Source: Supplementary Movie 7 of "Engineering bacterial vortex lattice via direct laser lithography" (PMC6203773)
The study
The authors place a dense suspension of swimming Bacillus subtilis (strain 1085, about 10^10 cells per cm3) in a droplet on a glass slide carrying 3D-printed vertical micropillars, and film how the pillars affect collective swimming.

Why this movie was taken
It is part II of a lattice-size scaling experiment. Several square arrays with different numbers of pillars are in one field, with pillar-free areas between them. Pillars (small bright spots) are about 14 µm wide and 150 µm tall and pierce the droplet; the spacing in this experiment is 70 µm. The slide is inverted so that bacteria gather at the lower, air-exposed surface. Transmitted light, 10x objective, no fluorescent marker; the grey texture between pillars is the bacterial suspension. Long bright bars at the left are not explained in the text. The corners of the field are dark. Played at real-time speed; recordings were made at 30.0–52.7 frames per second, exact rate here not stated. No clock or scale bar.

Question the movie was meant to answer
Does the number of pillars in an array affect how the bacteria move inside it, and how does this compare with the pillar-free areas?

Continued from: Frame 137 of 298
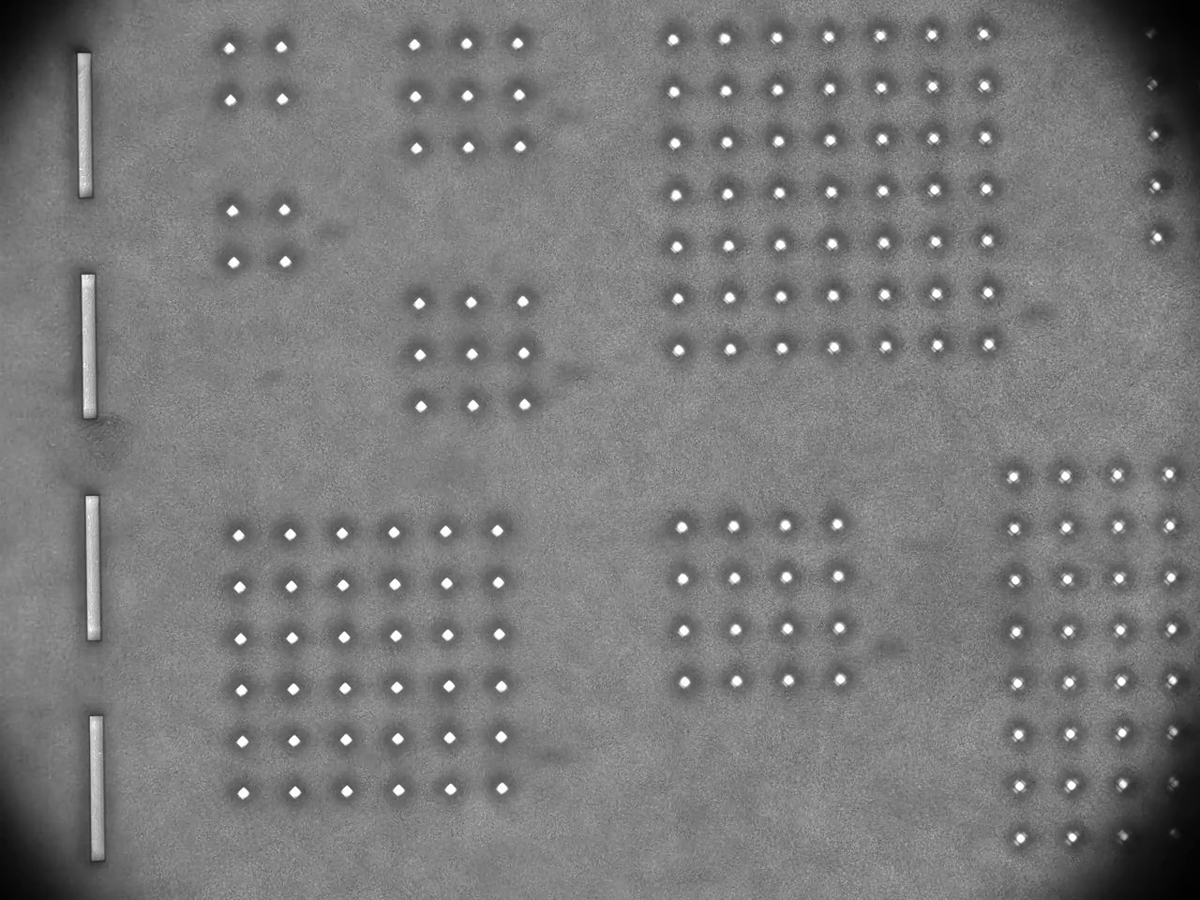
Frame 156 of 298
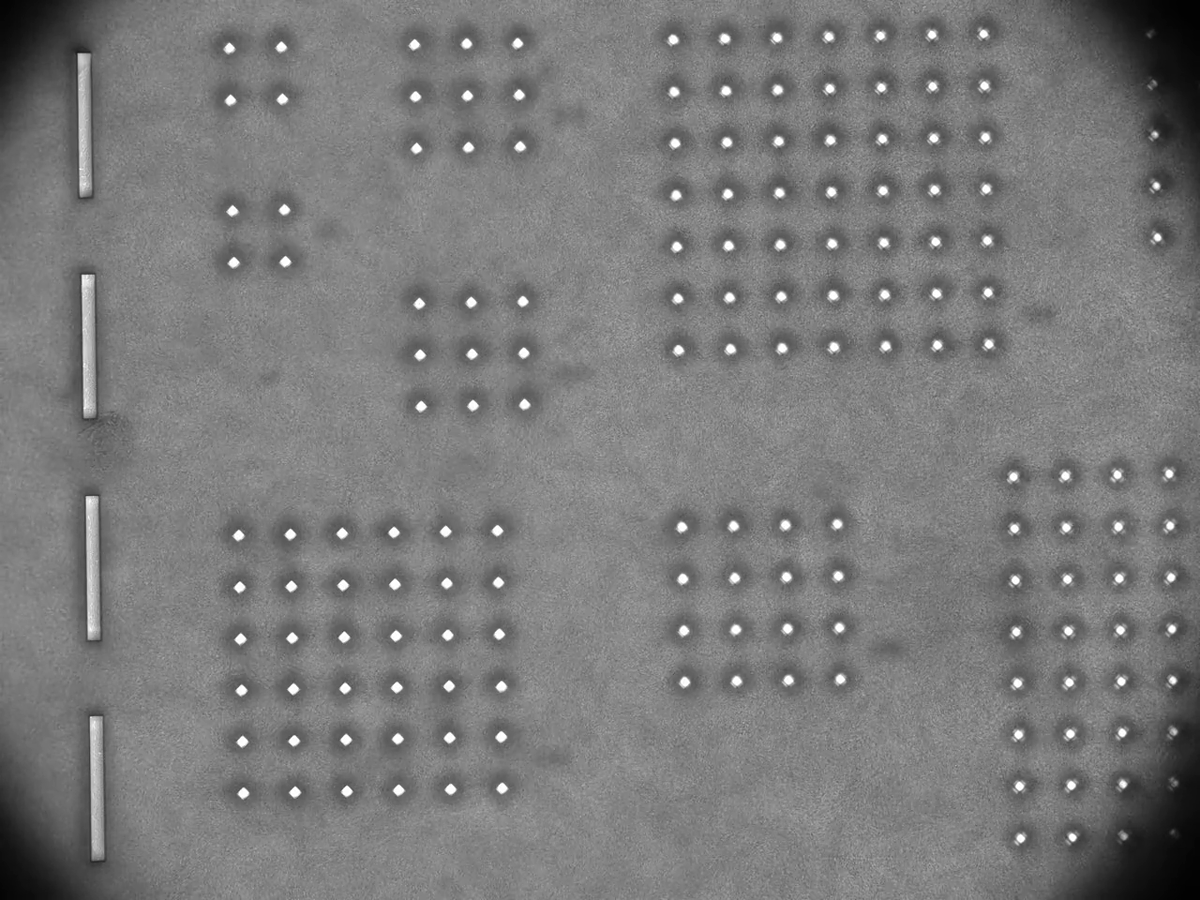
The bacteria keep the 4×4 in a full checkerboard for another 0.4 to 0.6 s, and the 7×7 stays near 96% opposed although a corner gap turns the wrong way for much of the interval and one inner gap does so near the end. The 3×3 arrays average about 67%, and a 2×2 array, with one gap, cannot form the pattern internally. About 2.9 to 5.2 s have now passed, too short for division to alter cell number, so swimming and flow alone maintain the order.

In a square lattice every gap can oppose all four neighbours without conflict, which is why the pattern can extend across a whole array. A corner gap has only two neighbours to hold it, so a push from the turbulence outside can probably reverse it more easily. Outside, only about 61% of places keep their turning direction over the interval, little above chance. A faint darker patch near one corner of the 4×4 is no stronger than other fleeting mottling in the crowd.

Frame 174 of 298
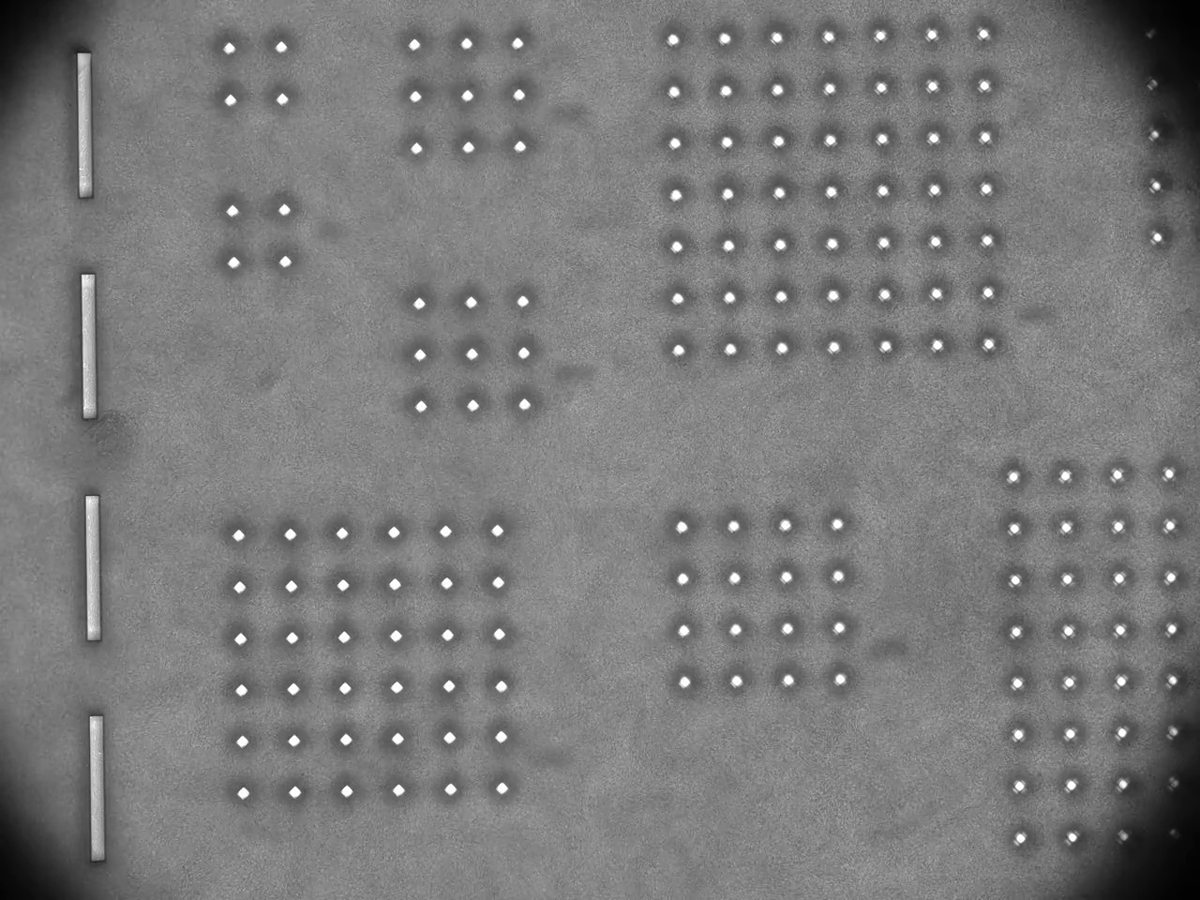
The bacteria in the open corridor between the 4×4 and the 7×7 organise into a fast jet late in this interval, streaming away from the large cut-off array toward the lower 3×3 and the 6×6. It is a broad stream about 100 µm wide, averaging near 1.6 µm per frame, or 50 to 85 µm/s. Such jets arise when neighbouring cells align and their driven flows add.

The 4×4 beside the jet still has about 97% of its neighbouring gaps opposed, so pillars shield the inner swirls from a strong passing stream. The 7×7 slips to about 92%: a corner gap and the outer gap next to it reverse together, keeping opposition between themselves but clashing with the rest.

About 3.3 to 5.8 s have passed. In dilute culture a *B. subtilis* cell typically tumbles about once a second, so an individual heading would already be lost. Most inner gaps of the 7×7 have kept their sense far longer, so rotation there belongs to the crowd and not to any one cell.

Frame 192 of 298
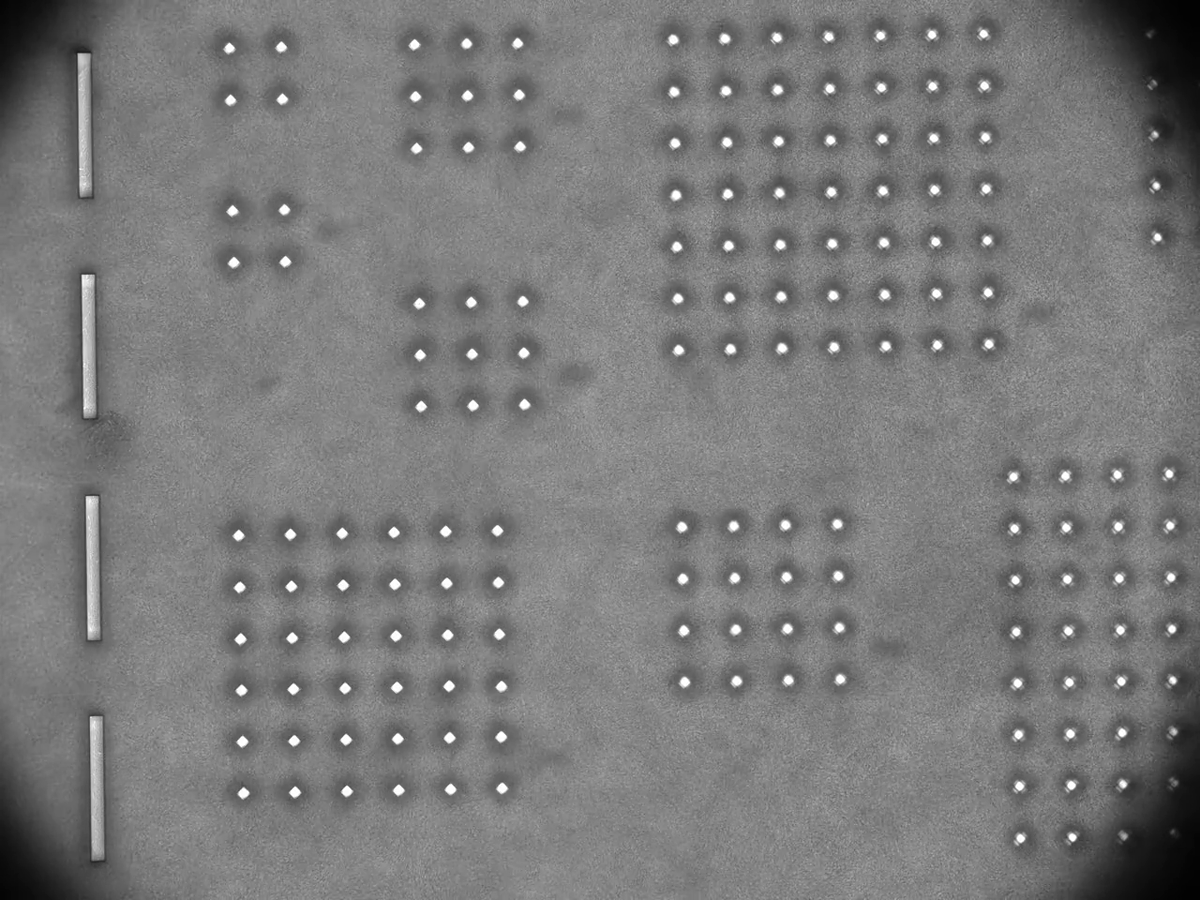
The bacteria extend the jet between the 4×4 and the 7×7 to roughly 600 µm, with its fastest band above 3 µm per frame, and then lose it: by the end of this 0.3 to 0.6 s it has slowed and broken into shorter streams. An open stream can be strong but does not last without pillars to fix it. In the 4×4 every gap still opposes its neighbours, and the 7×7 is near 97%. The 6×6 falls to about 76%, partly because an inner gap turns with its neighbours.

Collective motion needs continuous power. *B. subtilis* flagella run on ion gradients that respiration maintains, and at this density cells could probably use up their dissolved oxygen within seconds to tens of seconds without resupply. About 3.6 to 6.4 s have passed with no loss of swimming speed, so oxygen entering at the exposed surface probably matters already. Stirring by the swimmers would help carry it deeper, by wandering jets outside the arrays and by steadier circulation inside.

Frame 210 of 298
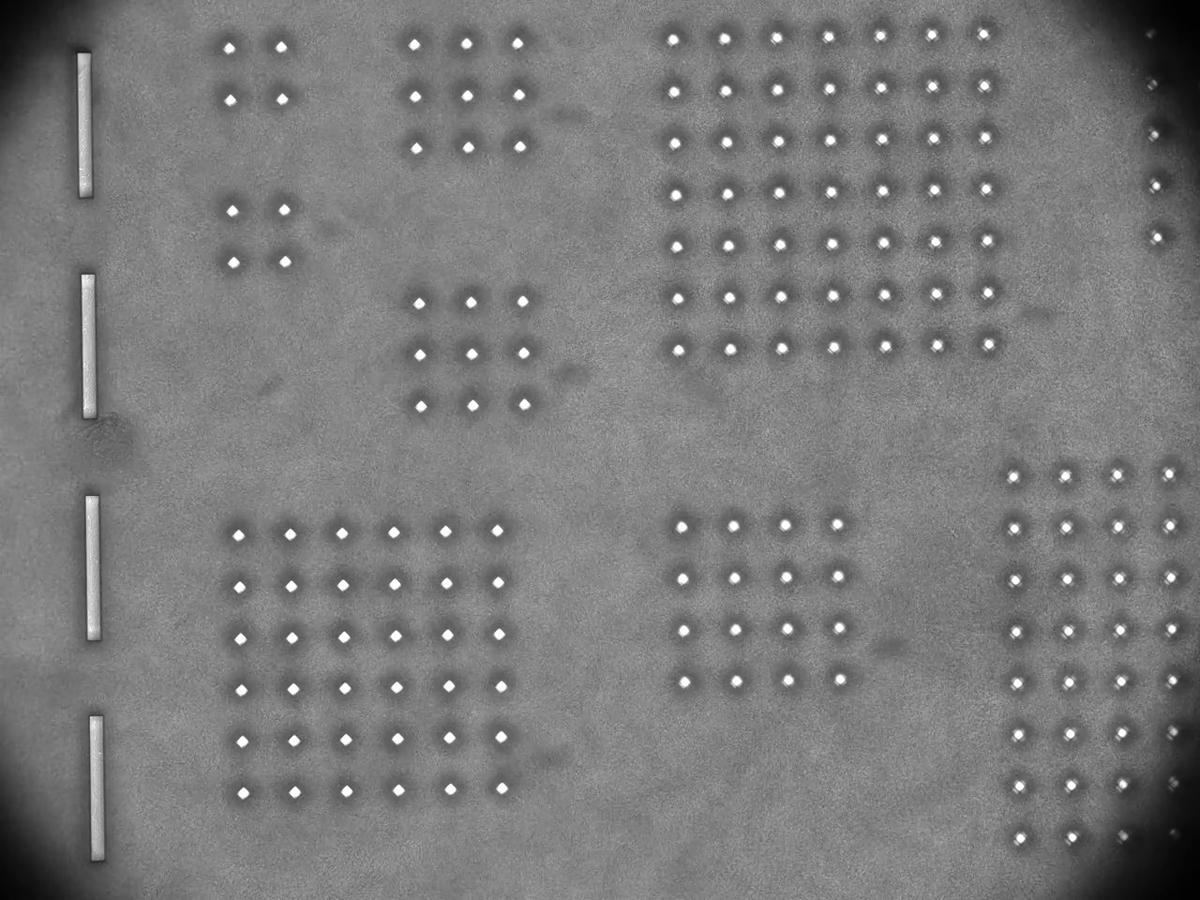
The bacteria keep about 97% of neighbouring gaps opposed in the 4×4 and 94% in the 7×7 over this 0.3 to 0.6 s, with the 7×7 exceptions at a corner and along the outer row. The upper 2×2, clockwise for the previous few seconds, turns counterclockwise, and the upper 3×3 is at chance. The jet between the 4×4 and the 7×7 has gone, and the strongest open swirl now turns counterclockwise between the lower 2×2 and the 6×6. Faint slanted streaks beyond the 4×4 lie where cells stream diagonally, so they may be aligned or slightly crowded cells.

At this scale viscosity overwhelms inertia: a swirl would stop almost at once if its cells stopped swimming, and a push in one gap reaches the next within milliseconds. Memory of rotation must therefore lie in cell alignment. It lasts well under a second at a fixed open place but several seconds in most 7×7 gaps, so pillars and opposing neighbours probably renew the same alignment continually.

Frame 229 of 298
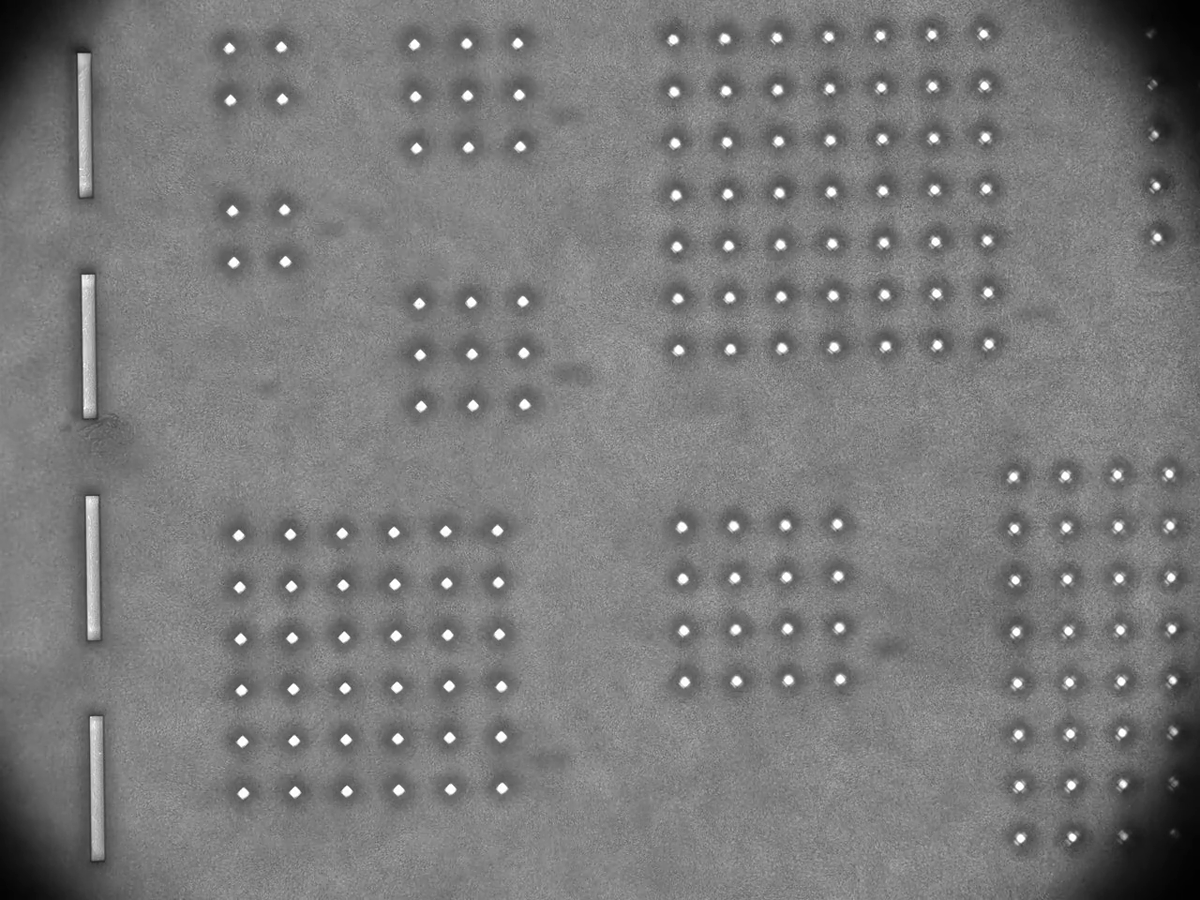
The bacteria reverse some swirls during this 0.4 to 0.6 s. The upper 2×2 keeps its new counterclockwise sense. In the 6×6, an inner gap that has been turning with its neighbours recovers just as the gap beside it reverses, so the fault moves from one gap to the next and opposition stays near 81% of pairs. A corner gap of the 4×4 is also reversed for part of the interval. The 7×7 holds at about 98%.

Square gaps between upright pillars look the same to clockwise and counterclockwise flow, so each swirl's direction is set by its neighbours and by chance. In closed wells of the same strain, persistent rotation gives way to periodic reversals as the radius grows through about 44 to 51 µm (PMC11929451). A 70 µm gap is narrower than that, so these reversals probably come from turbulence and conflicting neighbours acting through the openings. Because a reversal leaves a swirl clashing with its neighbours, it is often undone.

The slanted streaks beyond the 4×4 fade, so they lasted well under a second.

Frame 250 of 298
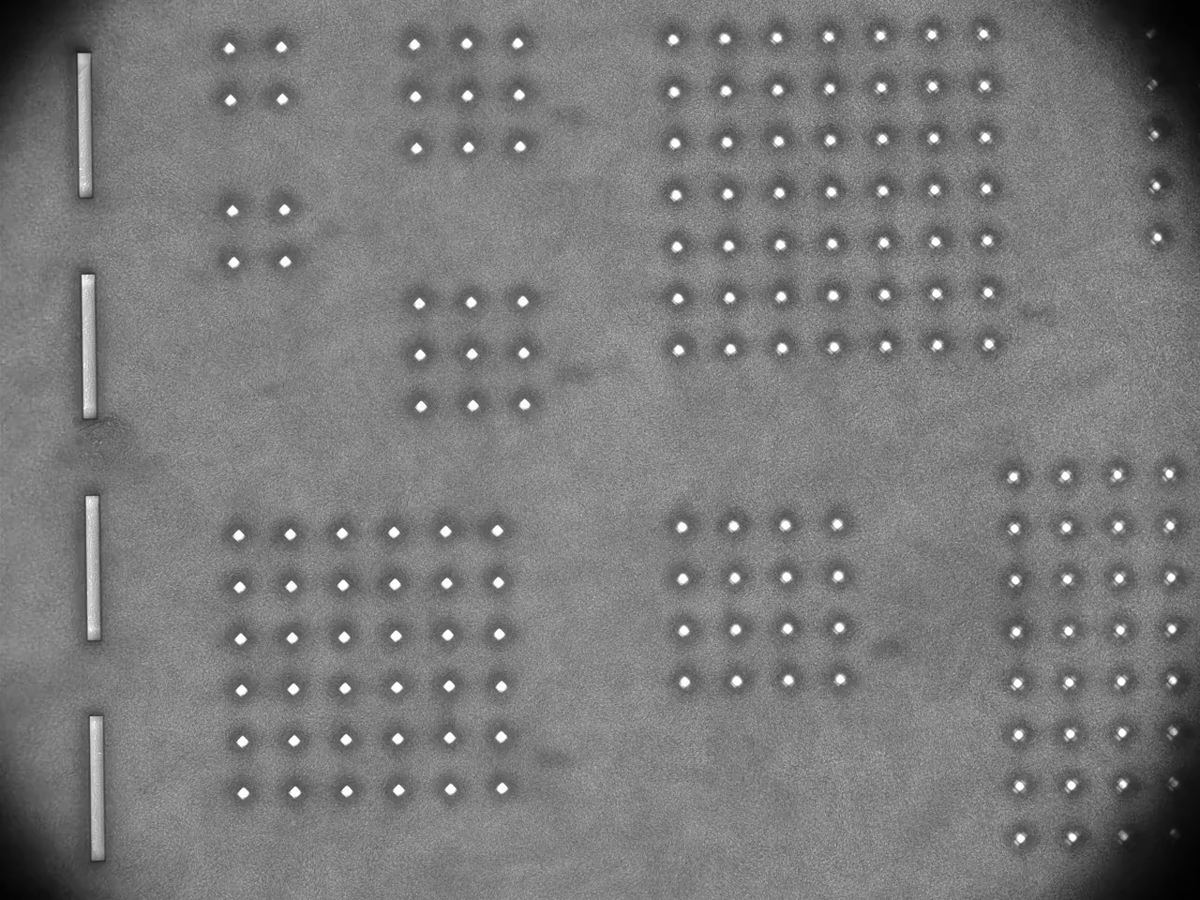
The bacteria keep the 7×7 near 94% opposed for another 0.4 to 0.7 s, with the faults in its outer row, and the 4×4 near 95%. In the 6×6 the fault spreads across a group of adjoining gaps. The upper 2×2 returns to clockwise, its latest of several reversals. The broad darker zone beside the 4×4 is crossed by flow as fast as in other open areas, so it is not a stalled crowd; it keeps its place on the slide and is probably a fixed feature or a thicker layer.

Where the cells gather also matters. The air side of the droplet resists sideways flow far less than glass does, unless secreted surfactants or a surface film stiffen it, so cells there can probably drive stronger in-plane flow. Because the pillars pierce that surface, they are probably the main solid brakes on the layer. That fits flow inside the gaps at about half the open speed, with swirls pinned in place, while open swirls form, shift and vanish.

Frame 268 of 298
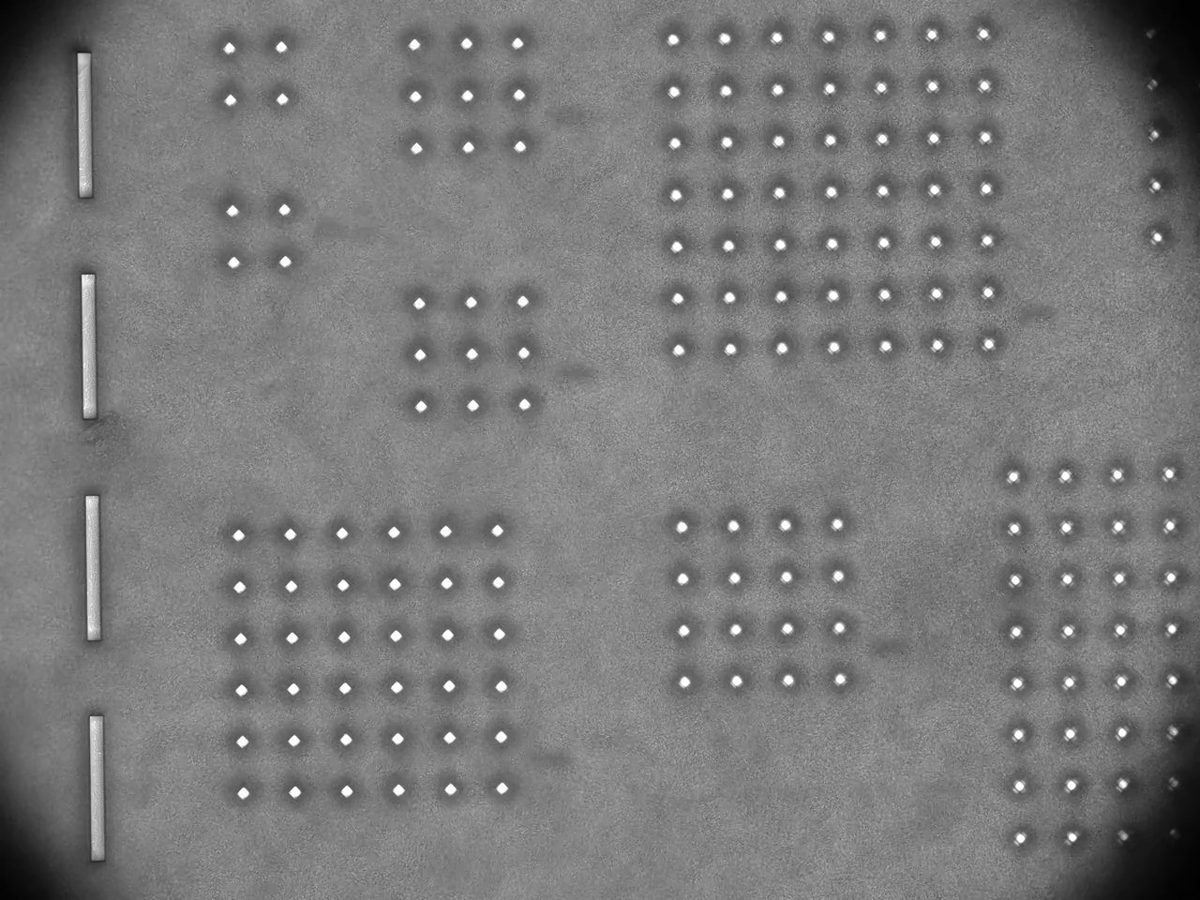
The bacteria make the 7×7 fully alternating again over this 0.3 to 0.6 s, so its reversed outer gaps have returned to the sense they had before. The 4×4 stays near 88%, but a corner gap and the edge gap beside it reverse together midway. Both 3×3 arrays are at or near chance. Outside, a counterclockwise swirl persists between the lower 3×3 and the 6×6.

The number of cells per gap helps explain why this ordering leaves density even. At the stated average density, a 70 µm gap holds about 500 cells in every 10 µm of depth, and more where they gather at the air surface. Independent swimmers would vary that count by only a few percent. Alignment can enlarge such fluctuations in other active suspensions, but crowding limits them. With so many cells per gap, a swirl's direction is a group property that no single turning cell should reverse. When a gap does flip, many cells must realign together, which is probably easier at an array's edge.

